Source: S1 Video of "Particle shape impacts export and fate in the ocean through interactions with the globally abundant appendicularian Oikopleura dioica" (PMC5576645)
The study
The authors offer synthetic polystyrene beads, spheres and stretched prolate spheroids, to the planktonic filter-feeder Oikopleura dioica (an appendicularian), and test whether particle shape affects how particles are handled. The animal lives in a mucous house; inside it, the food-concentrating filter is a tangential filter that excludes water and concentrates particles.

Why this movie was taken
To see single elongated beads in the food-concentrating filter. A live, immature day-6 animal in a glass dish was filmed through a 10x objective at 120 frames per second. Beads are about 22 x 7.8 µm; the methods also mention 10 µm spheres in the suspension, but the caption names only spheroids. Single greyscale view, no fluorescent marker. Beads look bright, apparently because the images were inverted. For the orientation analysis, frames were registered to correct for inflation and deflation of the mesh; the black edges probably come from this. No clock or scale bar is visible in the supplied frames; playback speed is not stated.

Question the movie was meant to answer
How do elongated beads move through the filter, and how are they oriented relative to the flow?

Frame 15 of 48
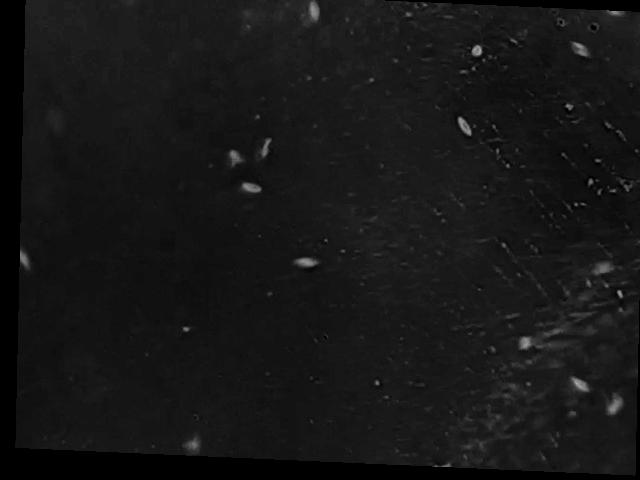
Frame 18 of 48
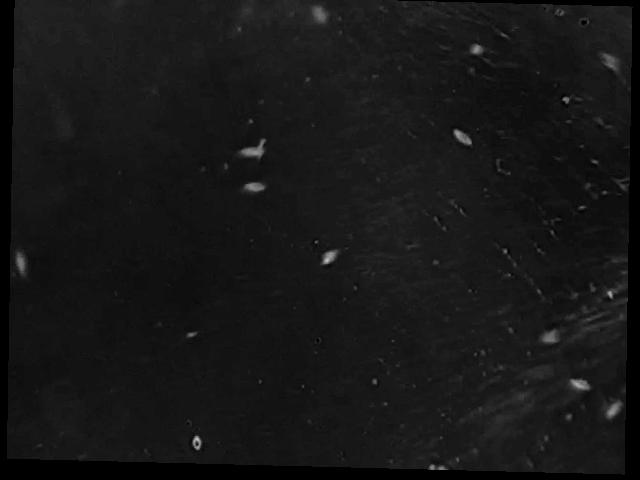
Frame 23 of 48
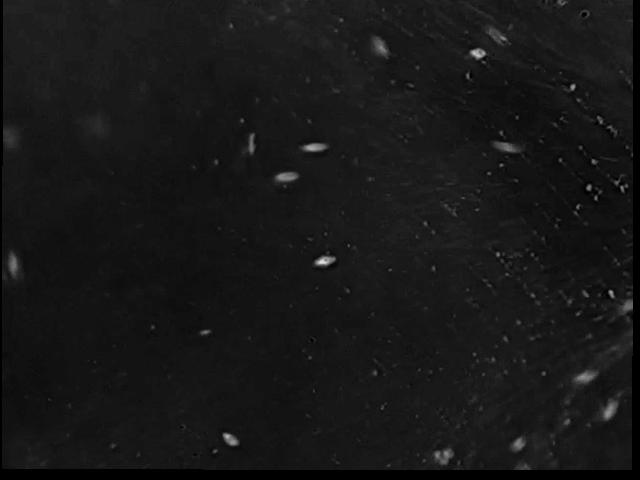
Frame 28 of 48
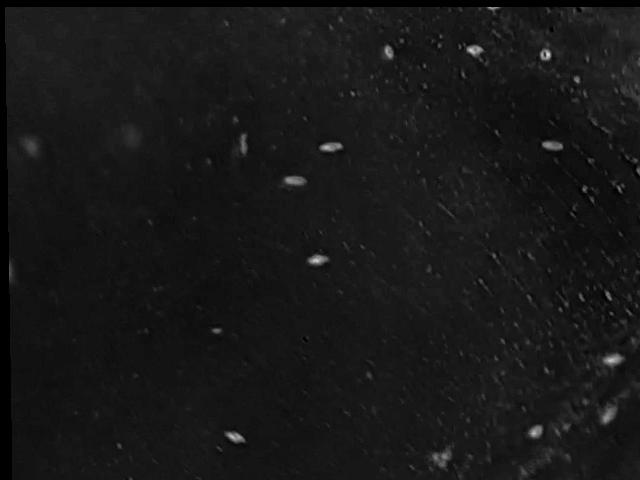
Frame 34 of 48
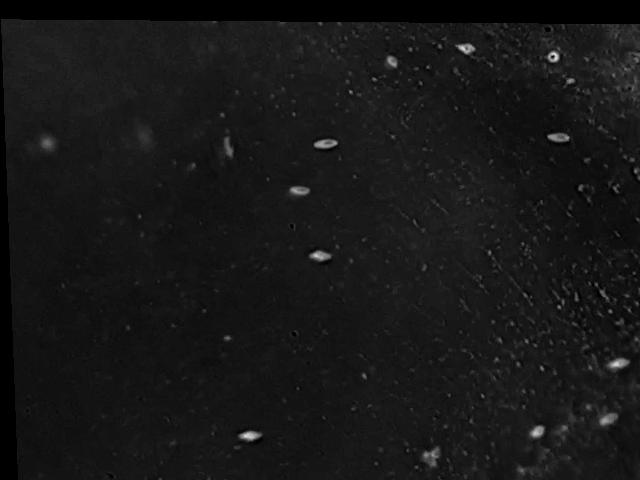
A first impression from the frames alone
One spheroid repeats the same flip just before each of the two flow surges. Seen: the bead is level at frame 15, nearly end-on at 17, steeply slanted at 18, then falls back toward level by about 23-28. It repeats the order: level at 34, end-on at 37, slanted the same way at 38, level by 43. The end-on views are about 20 frames apart, close to the roughly 18-frame spacing of the surges, and each comes at the onset of a surge the bead barely joins. The notes record both tumbles but not that they keep time with the flow. Established: in steady shear the tumbling period depends on shear rate and aspect ratio, not on a pump cycle. Inference: the pulse (shear or mesh jolt) triggers a flip and the bead then relaxes to level, so orientation may be set by phase of pumping rather than by a free orbit. With two cycles, coincidence is possible.

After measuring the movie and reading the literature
Pulsing flow may flip an elongated bead
In the feeding filter of a tiny marine animal, one elongated bead twice swung end-on and settled back to level, each time within six frames before a flow peak, but with only two flips of one bead and other turns off the beat, a link to the pump is not shown.

What cannot be settled comes first. Testing whether a bead flips in time with the pump needs many beats, the tail in view, and the bead's depth. This clip has two clear surges, no tail and one focal view, so cause is untested.

The flips are real: two, by one bead. The lowest bead of the central group is level at frame 16, nearly end-on at 17 and slanted +37 degrees at 18, then falls to about +6 by frame 28. It is level at 36, end-on at 37 (aspect ratio 1.04), slanted +56 degrees at 38 and back near level by 43. No duplicated frame or registration jump accompanies them.

The timing claim is weaker. Fast beads peak at frames 22-23 and 39-40. The first flip leads by five to six frames, the second by two to three. The same bead makes a third, opposite turn at frames 8-12 that the first reader omitted. Of three other followed beads, one goes end-on with the second flip, and it stays level through the first; the others turn at other times. A second flip would fall in the six frames before a surge by chance about one time in four.

Elongated beads in shear normally lie along the flow and flip briefly. Is this steady tumbling? At the two flips, four of four one-frame steps are at least 36 degrees, against a ceiling of 16-35 for one steady flip per 18-22 frames. But the bead's own earlier turn (12-27) and the neighbour's end-on turn (14-27) do not clearly exceed that ceiling. The fast steps favour unsteady forcing for these two flips only.

The bead also slid before each flip and slowed at it, and brightened afterwards. Contact with the mesh could do this, but is not seen. I tested whether other beads stop when they turn; they do not, so the idea is not general.

The 17-frame surge spacing would be 7 per second at 120 frames per second, near the 6.5 tail beats per second reported at 15 C in filtering Oikopleura; the link is inferred.

The source paper reports tumbling and shear-dependent flipping. Figure 6B shows this bead unlabelled, including overlapping level and slanted images, without timing against flow. Searches found no pump-locked particle orientation. I judge it known tumbling in a pulsed flow; locking is undecided and, on this evidence, unlikely.

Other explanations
1. True phase-locking, each stroke setting orientation (about 0.1). For: two flips of like slant before two peaks; neighbour joins flip 2; forward slide again at f46-48. Against: 0.18-cycle mismatch, f8-12 turn, neighbour level at f17, bottom bead off phase, 0.25 coincidence.
2. Steady free Jeffery orbit, independent of pumping (about 0.15). For: long level spells with brief end-on passages are its signature; middle-bead rates and the f8-12 turn fit the ceiling. Against: 4 of 4 target flip steps exceed it, and flow visibly pulses.
3. Bead tipped by touching, or held at one tip on, the mesh (about 0.18). For: slowing at 2 of 2 flips; nearly the same place at both (x 324-329, y 250-257); little movement at f39-45. Against: it travelled about 50 px before flip 1 and drifts about 15 px back and forward between flips; other beads turn without stopping; contact is not visible.
4. Registration, focus or frame artefact (about 0.02). Against; one bead turns end-on while neighbours stay level.

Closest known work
Nearest, opened: PMC5576645 (source). Same: same movie, tumbling and shear-dependent periodic flipping. Different: timing of flips against flow surges is not given. That timing, seen in 2 flips of 1 bead, is all that is left as new.
PMC10688231 (opened). Same: filtering O. dioica, 6.49 tail beats/s at 15 C, pulses of flow through pumping with intermittent arrests, re-stretching of the mesh that detaches particles so they move and reattach. Different: no orientation of elongated particles. It cites Conley et al. 2018 (self-cleaning filter), which my search did not return.
PMC5869621 (not opened): simulated nanorods in shear near a wall; no pulsing. PMC12423648 (not opened): swimmers in oscillatory flow; not passive spheroids. Jeffery tumbling is established knowledge.

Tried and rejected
Texture cross-correlation locks onto the near-static mesh; not used. Streak anisotropy mixes mesh lines with motion; not used for phase. Track 23 end-on list: defocused upper-right bead, fits below AR 1.45 in most frames; discarded. Bottom bead f14-18 cut by the frame edge; discarded. Top-5 speeds include tracking jumps, so peaks come from individual tracks. My general claim that beads turn on stopping was tested and failed in the other beads, so it is now confined to the target's two flips. Upper-branch turn rates are not used, as the sign of tilt is unknown. Searches in checks found no pump-locked particle orientation; they cover only open titles and abstracts.

